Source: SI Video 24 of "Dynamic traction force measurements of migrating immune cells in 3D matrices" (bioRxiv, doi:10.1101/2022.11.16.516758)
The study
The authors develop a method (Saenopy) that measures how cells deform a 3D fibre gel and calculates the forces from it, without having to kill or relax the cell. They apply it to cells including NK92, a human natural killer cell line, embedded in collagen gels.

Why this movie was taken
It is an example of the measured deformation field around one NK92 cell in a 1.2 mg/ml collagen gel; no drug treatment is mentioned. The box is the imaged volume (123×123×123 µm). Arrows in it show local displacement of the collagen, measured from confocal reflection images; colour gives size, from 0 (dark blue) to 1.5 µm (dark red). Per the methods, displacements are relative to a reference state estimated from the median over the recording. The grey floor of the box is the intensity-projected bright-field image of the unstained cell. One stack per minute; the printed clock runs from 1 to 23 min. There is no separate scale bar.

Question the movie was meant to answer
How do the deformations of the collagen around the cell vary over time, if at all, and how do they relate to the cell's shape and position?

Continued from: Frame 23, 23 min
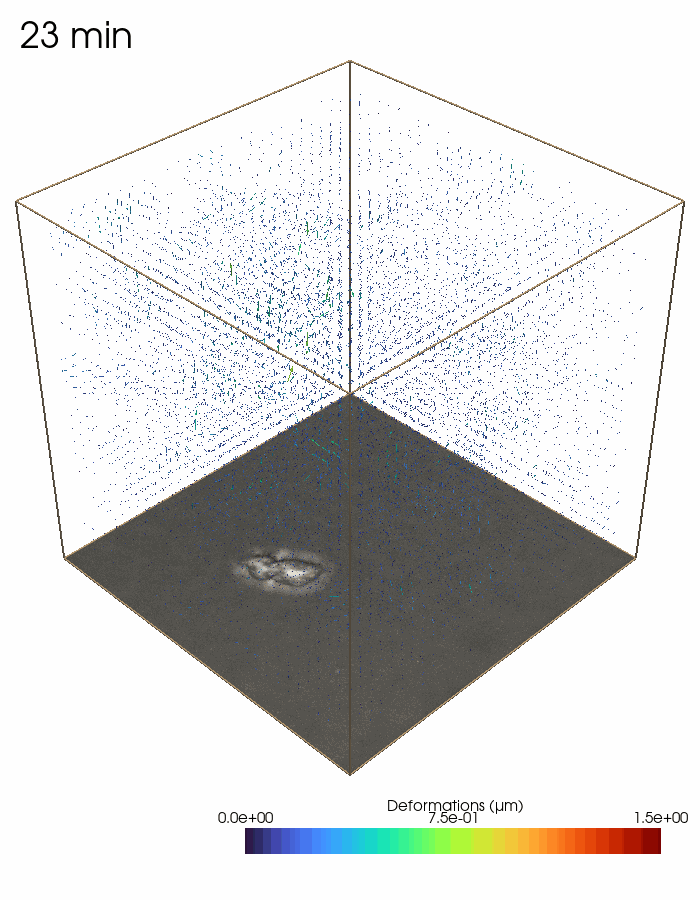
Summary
This NK92 cell changes shape within the collagen and gripped the network hard only once. From 1 to 3 min it was already polarised, with a broad body and a narrow extension, and showed no organised pull. At 4 min it pushed a small lobe beyond the body, and fibres at both ends of its long axis moved inward. At 5 min these opposed displacements reached about 1.5 µm, the top of the scale, with the cell lying between them, as expected if tension across the cell pulled on two anchorages.

By 6 min the body had moved about 10–12 µm forward past a constriction and most of the deformation had gone, so the gel recoiled largely elastically. The step did not last. The front peaked at 7 min and slipped back; the cell drew in its rear, exchanged volume between two lobes across a neck (12–15 min), then withdrew the front lobe and rounded up (16–21 min) with its body within a few micrometres of the starting place. By 23 min it had formed a new lobe at the same end. In lymphocytes generally, actin polymerisation and actomyosin contraction drive such changes; neither was labelled here.

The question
The movie answers this partly. Collagen deformation clearly varies over time: a strong paired inward field appears at 4 min, peaks at 5 and collapses by 6. It lines up with the cell's ends and comes just before or during its one clear forward step. Later shape changes, and the return of the body by 16–18 min, bring no comparable field, so neither shape change nor movement alone predicts loading.

Weak displacements are less clear. They are smallest near 12–13 min and higher at both ends of the recording, as slow drift about a median reference would produce. Steady pull stays hidden. Scattered, mostly vertical vectors probably lie above the cell, at least at 5 min, where optical distortion by the cell is a likely cause.  One cell and one burst cannot establish a rule.

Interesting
1. The forward passage came with a strong pull, but the return and the new lobe at 23 min did not. Protrusion or squeezing may be insufficient to load the gel without firm grip, or the pore may have been widened by the first passage. Confidence is low to moderate; the recording stopped too soon. Label actin, myosin and nucleus, vary pore size, and block integrins or myosin.

2. Both ends loaded and released together, within the one-minute sampling. One grip slipping, or myosin relaxing, would unload both. The coupling is fairly certain, the cause unknown. Image every few seconds with adhesion and myosin reporters.

3. The constriction returned to nearly the same place in the gel, within about 2 µm, at 4–5, 12–15 and 23 min, while lobes on either side swelled and shrank. A fixed collagen pore explains this more simply than a ring made by the cell, but fibres at the neck were not resolved, nor was lobe volume measured. Label cytoplasm, nucleus and collagen in 3D to see whether fibres encircle the neck; then inhibit myosin.

